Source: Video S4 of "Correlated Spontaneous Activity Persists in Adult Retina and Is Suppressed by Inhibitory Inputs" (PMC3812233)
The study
The authors combine patch-clamp recording and calcium imaging in wholemount mouse retina to ask what happens after development to the circuitry behind spontaneous retinal activity, and how inhibitory inputs and other signalling components affect it.

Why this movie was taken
It belongs to a set comparing control, inhibitory blockade (SST: strychnine, SR-95531, TPMPA) and nifedipine, an L-type calcium channel blocker. This is the nifedipine condition in wild-type (C57BL/6J) P47 retina; the text implies nifedipine was added to SST, but the label says only nifedipine. The ganglion cell layer is loaded by local injections with the calcium indicator Oregon Green BAPTA-1 AM (green, brighter when calcium rises). Single panel, 20×. Pseudocolour overlaid on the original green video marks ΔF/F relative to the initial frame, shown only above 50% of maximum and after noise filtering. Acquired at 24 frames/s, averaged in pairs to 12 ΔF/F frames/s; no clock or scale bar is printed. On-screen text gives age, condition, mode and magnification.

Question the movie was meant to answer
With nifedipine present, what calcium activity occurs across the retina, and does it have any organisation in space or time?

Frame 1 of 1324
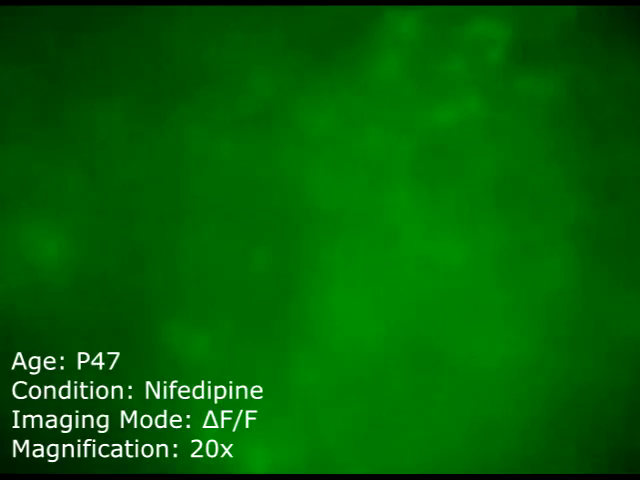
The ganglion cell layer of this adult retina holds ganglion cells, whose axons form the optic nerve, and displaced amacrine cells. Bipolar cells excite them with glutamate, while amacrine cells restrain both through GABA and glycine. In developing retina, spontaneous waves sweep this layer, driven first by acetylcholine and later by glutamate, and they normally fade around eye opening. At P47 the question is whether the wave-generating circuitry persists, held in check by inhibition. Strychnine blocks glycine receptors, and SR-95531 and TPMPA block GABA-A and GABA-C receptors; the text implies this blockade is present here, though the label names only nifedipine. Nifedipine tests whether L-type channels are needed, and it could act in two places: on the calcium entry that triggers bipolar cell glutamate release, or on calcium entry in the recorded cells themselves. Lost signal therefore would not by itself prove lost spiking.

The layer now gives its reference level of Oregon Green BAPTA-1 fluorescence: a broad, uneven glow with a few blurred, probably soma-sized bright spots, most likely reflecting patchy dye loading and out-of-focus tissue as well as resting calcium. No ΔF/F overlay appears, but this frame defines the baseline, so its absence cannot show that the cells are silent.

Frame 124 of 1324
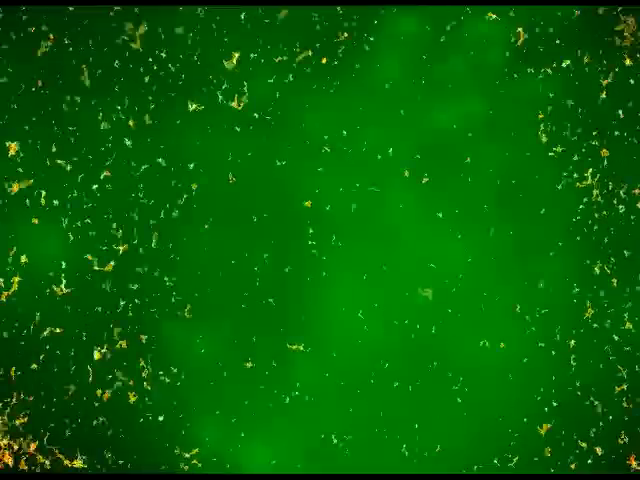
The ganglion cell layer shows no coordinated calcium event over this interval, about ten seconds if each frame is one ΔF/F sample. When the same field is recorded with inhibition blocked and no nifedipine, a wave fills much of the tissue with a broad, nearly continuous sheet of raised calcium behind a moving edge. Here the ΔF/F signal is only scattered, irregular flecks, mostly smaller than a soma, that change from moment to moment without a front or direction. They thin out and return across the field, and crowd into the dimly loaded margins, where a low baseline inflates ΔF/F, so most are probably noise rather than calcium entry.

One larger patch returns beside the bright soma-like structure in the upper part of the field. It could be a single active cell, or slight tissue movement at a bright edge.

This fits L-type channel block preventing organised activity, but an interval between waves would look the same, and small, unsynchronised transients could be hidden in the noise.

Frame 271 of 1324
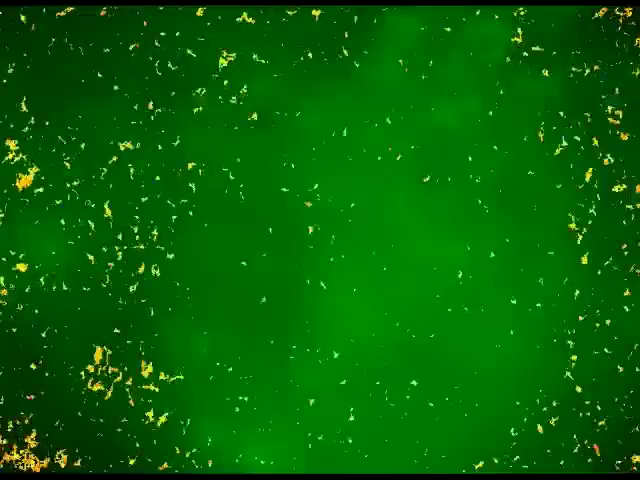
The ganglion cell layer still shows no wave, now over roughly 22 seconds if each frame is one ΔF/F sample. A recruited front should leave a broad calcium sheet that shifts across the tissue and persists for seconds, as waves do in this field when inhibition is blocked without nifedipine. Instead the flecks become sparse, build, thin, and then surge near 21 seconds to about 5% of the field, while the well-loaded centre stays nearly clear and its underlying dye glow is steady. Both dim margins brighten in the same sample. A return on opposite sides without passage through the centre argues for noise or a small field-wide brightness shift rather than spreading excitation.

The one possible exception is a loose cluster of larger patches in the dim lower-left tissue at the end of the interval. A few neighbouring cells could be raising calcium there, but similar patches appeared earlier in the same area and no spread is visible yet.

If inhibition is blocked as implied, the continued quiet fits L-type channels being needed, probably for bipolar glutamate release, though a longer gap between waves remains possible.

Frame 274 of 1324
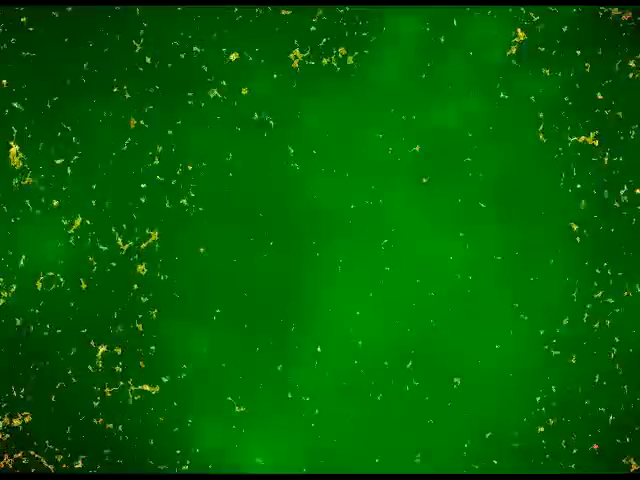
The ganglion cell layer recruits no wave from the loose cluster in the dim lower-left tissue. Within about a quarter of a second, if each frame is one ΔF/F sample, most of its larger patches break into thin fragments, and the tissue beside it gains only scattered flecks, with no advancing front. In other neurons filled with Oregon Green BAPTA-1, calcium signals from a burst of spikes usually decay over several hundred milliseconds or longer, as calcium is buffered and pumped out. Such fast reshaping therefore makes the cluster more likely noise than several cells firing together. A weak transient hovering near the display threshold could also drop out this quickly, and a few fragments do remain in place.

A soma-like ring appears further up on the same side, perhaps a cell's edge crossing threshold, but one brief outline cannot establish activity. The well-loaded centre stays quiet, so the case for suppressed waves is unchanged; this interval is too short to strengthen it.

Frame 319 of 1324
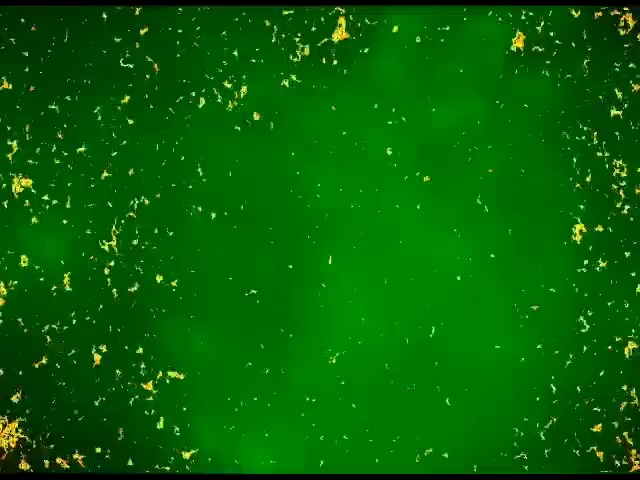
The ganglion cell layer still recruits no wave over roughly four seconds, if each frame is one ΔF/F sample. Signal on opposite margins thins out, partly recovers, thins again and is now dense, nearly in step and without crossing between them. A travelling wave would reach the two sides at different times. Cells firing synchronously across the field could rise together, but the well-loaded centre should then respond too, and it gains only isolated flecks. Out-of-focus dye there could dilute small transients, though probably not a strong shared burst.

The darkest lower-left corner lights up repeatedly, yet it nearly empties whenever the other margins do. This points to a shared brightness fluctuation acting on a low baseline rather than a local pacemaker cell. The soma-like ring was lost in well under a second, which weakens the case that it was an active cell.

The tissue remains consistent with L-type channel block suppressing waves, but about 27 seconds of quiet could still fall between waves.

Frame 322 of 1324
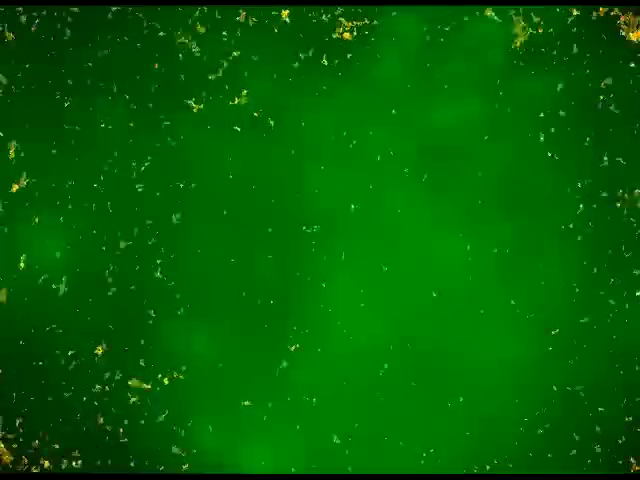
The ganglion cell layer still shows no wave. Over about a quarter of a second, if each frame is one ΔF/F sample, the signal thins on both dim margins without moving into the well-loaded centre. The dense lower-left corner breaks down along with them, too fast for the usual clearance of a strong somatic calcium rise, which supports the earlier reading of a shared brightness fluctuation over a local pacemaker cell.

The drop is not uniform. The upper-right corner goes the other way and becomes denser, with about a fifth of it above threshold, and a few small patches persist near the upper edge and in the lower-left tissue. These could be cells holding raised calcium, but that corner has almost no dye, so local noise on a very low baseline fits better, and none of the patches recruits its neighbours.

The interval is no more than a flicker, so it adds nothing new about whether L-type channel block has abolished waves.

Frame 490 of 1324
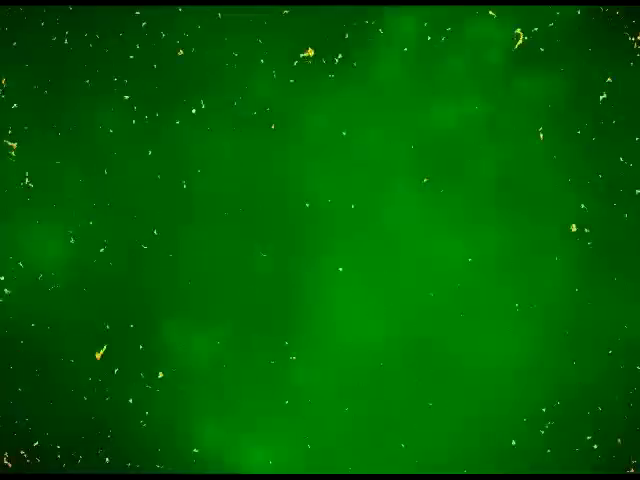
The ganglion cell layer recruits no wave over another roughly 14 seconds, bringing the quiet to about 41 seconds if each frame is one ΔF/F sample. The flecks surge several times, notably near 28 to 29, 33 to 35 and 40 seconds, covering at most about 4% of the field and thinning between. Both dim margins rise in the same sample, with only a dusting in the centre. The surges have no visible origin or front, so they again look like a shared fluctuation rather than cells exciting their neighbours.

A few small patches recur at nearly the same places: a curved one beside the bright structures near the upper edge, one at the left margin and one in the lower-left tissue. These could be single cells with repeated calcium rises, but a spot that happened to be dim in the single reference frame, or an edge that moved slightly, would also keep crossing threshold.

The quiet now exceeds the longest gap between events, about 27 seconds, in the same field under inhibitory blockade without nifedipine, if both recordings share a time base. That strengthens the case that L-type channel block suppresses waves.

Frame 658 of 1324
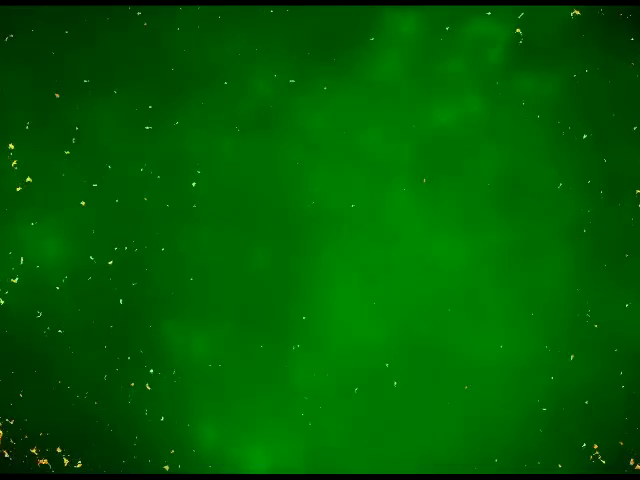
The ganglion cell layer recruits no wave over another 14 seconds or so, extending the quiet to about 55 seconds if each frame is one ΔF/F sample. The main change is a lasting quietening of the flecks: they surge in both margins until about 47 seconds, then drop to a few tenths of a percent of the field and stay there. The dye glow falls with them, by about 1% in the centre and 2% at the margins. A field-wide dimming too small to mark on its own would push low-baseline pixels back below threshold, so the earlier flecks probably tracked overall brightness. A slight fall in resting calcium throughout the tissue is also possible.

The recurring patches follow the same trend. The curved patch near the upper edge fades to fragments and the lower-left one becomes occasional. The left-margin patch returns in most samples but strengthens when the other flecks do, as a low-baseline spot would, although a weakly active cell remains possible.

The small loss of glow makes indicator loss an unlikely explanation for the quiet. It does not show that the circuit could still fire: without recovery after nifedipine washout, network rundown could look like L-type channel block.

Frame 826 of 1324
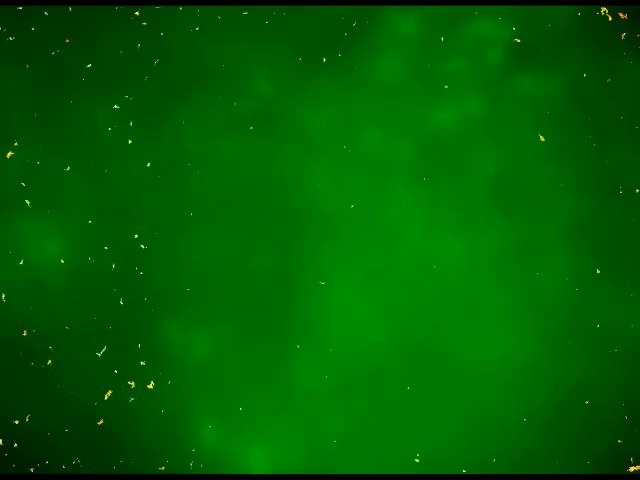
The ganglion cell layer recruits no wave over another 14 seconds, extending the quiet to about 69 seconds if each frame is one ΔF/F sample. This is the sparsest stretch so far: flecks typically cover about a third of a percent of the field and never much more than 1%, with the well-loaded centre almost clear. The dye glow stays at its slightly lowered level.

The upper-right corner briefly gains a cluster near 67 seconds while the lower-left corner stays sparse, and later the reverse occurs. A shared brightness fluctuation therefore cannot explain every patch. Local noise on a very low baseline probably adds to it. A small group of active cells is possible, but the cluster is gone about a quarter of a second later, faster than a strong calcium rise usually clears, and its neighbours are not recruited. The late scatter of small patches in the lower-left tissue likewise has no front.

If excitation does arise locally, it is not propagating. That would fit L-type channel block weakening the glutamate release that couples neighbouring cells, although isolated transients cannot be confirmed here.

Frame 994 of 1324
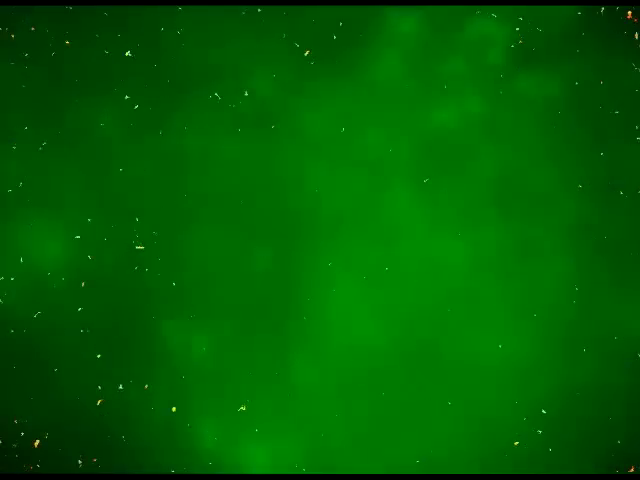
The ganglion cell layer recruits no wave over another 14 seconds, bringing the quiet to about 83 seconds if each frame is one ΔF/F sample. In developing mouse retina, glutamatergic waves recur about 1.7 times a minute (PMC7177749), and in this same field under inhibitory blockade without nifedipine the gaps are shorter still, so a gap between waves is no longer a comfortable explanation.

The flecks recover slightly as the dye glow creeps back up. The upper-right corner fills early, near 70 seconds, and then both margins brighten together near 77 and 81 to 82 seconds, each time covering under 2% of the field. The margins rise in the same sample and nothing crosses the well-loaded centre between them, so this is not excitation travelling from one side to the other.

Small patches in the lower-left tissue reappear at nearly the same places in about a third of samples. A few cells could be firing repeatedly, since blocking L-type channels leaves other calcium entry routes open. Fixed spots with a low reference value are likelier, because the patches have ragged shapes, rise with the other flecks and recruit no neighbours.

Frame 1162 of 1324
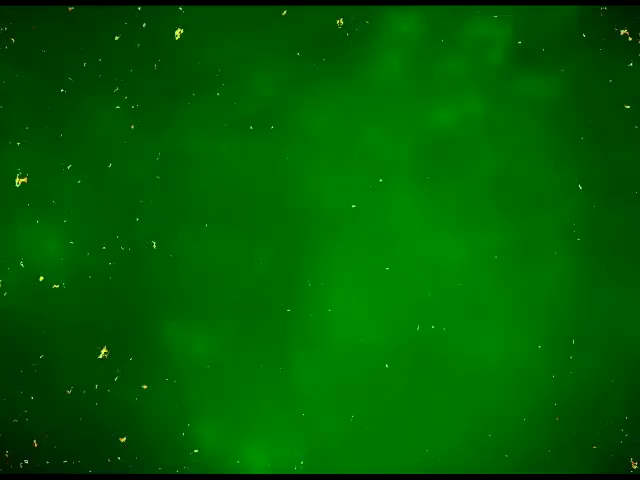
The ganglion cell layer recruits no wave over another 14 seconds, bringing the quiet to about 97 seconds if each frame is one ΔF/F sample. From about 89 to 91 seconds, flecks crowd both margins in a burst of flickering samples, most densely on the left and in the lower-left corner, then mostly clear within a quarter of a second. Those sides brighten in the same sample while the well-loaded centre gains only scattered specks. In this field under inhibitory blockade without nifedipine, waves that cross the tissue reach one margin roughly one to eight seconds after the other and last for many seconds, so this looks again like a shared fluctuation on a low baseline.

One small patch in the lower-left tissue keeps returning to nearly the same place before, during and after that surge. A cell firing repeatedly through calcium routes nifedipine spares could do this, but so could a spot with a low reference value. Patches on the left margin also return to fixed places in most samples, yet they grow and shrink with the other flecks, which favours low-baseline spots over independent cells. No patch recruits its neighbours, so L-type channel block stopping propagation remains the favoured reading, if inhibition is blocked here as implied.

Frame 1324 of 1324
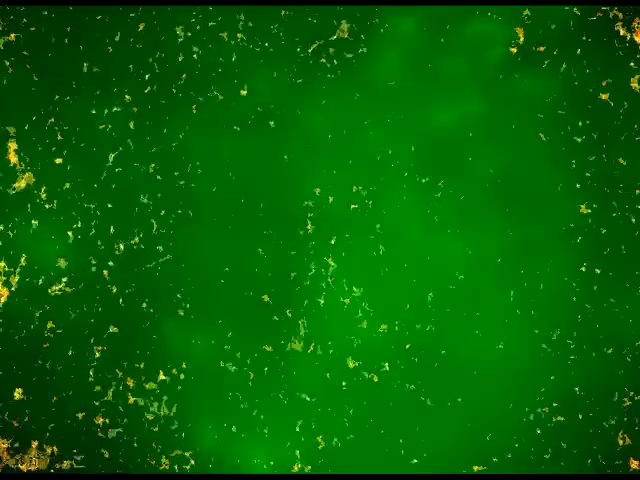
The ganglion cell layer reaches the end of the movie with no recognisable wave, about 110 seconds in all if each frame is one ΔF/F sample. Flecks surge near 103 and 105 seconds, almost vanish for about a second, flicker back, and then jump in the last quarter second from about 1% to 4% of the field. This final scatter lies on both margins and dots the well-loaded centre more than at any earlier time, though still only about 2% of it. It has no leading edge and few patches look like whole cells, so a shared fluctuation remains likelier than synchronous firing. Because the recording stops here, its decay cannot be tested.

The left-margin patch returns in most samples and enlarges with the final surge, as a low-baseline spot would, though a weakly active cell is possible. The lower-left patch also recurs more often here, as flecks in general become commoner.

Overall, the retina shows no organised activity, whereas the same field under inhibitory blockade without nifedipine produced seven large events in a recording a little over twice as long. If inhibition is blocked here too, this supports wave generation needing L-type channels, probably for bipolar glutamate release. Washout is still needed, and sparse, unsynchronised firing is not excluded.

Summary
In the ganglion cell layer, bipolar cells excite ganglion cells with glutamate while amacrine cells restrain both with GABA and glycine. If that inhibition is blocked, as the text implies, excitation could spread as waves. Nifedipine blocks L-type channels, which support bipolar glutamate release (PMC3548577) and probably also admit calcium into the recorded cells.

At P47 the layer recruits no recognisable wave over about 110 seconds, if each frame is one ΔF/F sample; some displayed frames appear to blend neighbouring samples, so times are approximate. Oregon Green BAPTA-1 gives only scattered, mostly subcellular flecks, concentrated in the dim margins and never covering more than about 5% of the field. They surge repeatedly until about 47 seconds, then drop and stay sparse as the dye glow falls by 1 to 2%, recover partly, and jump again in the last quarter second. Fleck density in one sample does not predict density a quarter second later, unlike calcium signals that decay over hundreds of milliseconds or longer. Most flecks are probably noise or shared brightness fluctuation on a low baseline.

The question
With nifedipine present, no calcium activity travels across the retina or recruits neighbouring tissue in sequence. The companion recording of this same field under inhibitory blockade without nifedipine shows what was missing: seven large events in 3040 frames, each covering 31 to 93% of the field as a broad sheet, usually including the well-loaded centre, and never more than about 27 seconds apart. Waves crossing that tissue reached the left margin about one to eight seconds after the right. Here the two margins flicker in the same sample (correlation 0.9), with no lag. The flecks' organisation, dim margins, shared timing and a few fixed places, is better explained by low baseline and shared fluctuation than by circuit activity. The quiet therefore fits L-type channels being needed for waves, provided inhibition was blocked here too; the label names only nifedipine, and intact inhibition alone would also keep the retina quiet. Isolated or weak firing is not excluded, and washout would be needed to rule out rundown.

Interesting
1. Small patches recur at fixed places, at the left margin, in the lower-left tissue and near the bright upper structure, in frames 274, 490 and 1324 among others. They could be cells with calcium entry that nifedipine spares, but they grow with the other flecks, and the companion recording of this field has its recurring spots mostly elsewhere, as low values in each reference frame would produce. Confidence in activity is low. Recompute ΔF/F with a time-averaged baseline after motion correction, and patch the cells there.

2. Flecks drop about fourfold near 47 seconds while the glow dims slightly across the whole field. A brightness or focus change is likeliest; a small field-wide fall in resting calcium is possible. The final surge, which reaches the centre more than any other, may be the reverse. Confidence in a biological cause is low. Record longer, with simultaneous patch-clamp and a calcium-insensitive reference dye.

3. A soma-like ring appears in left-side tissue in frame 274, and an irregular patch lies near that place in frame 1324. This could be a cell whose cytoplasm carries dye around a darker nucleus. Confidence is very low, because the ring is gone a quarter second later. Take a confocal stack there and test for calcium transients, then add tetrodotoxin to see whether any depend on spikes.

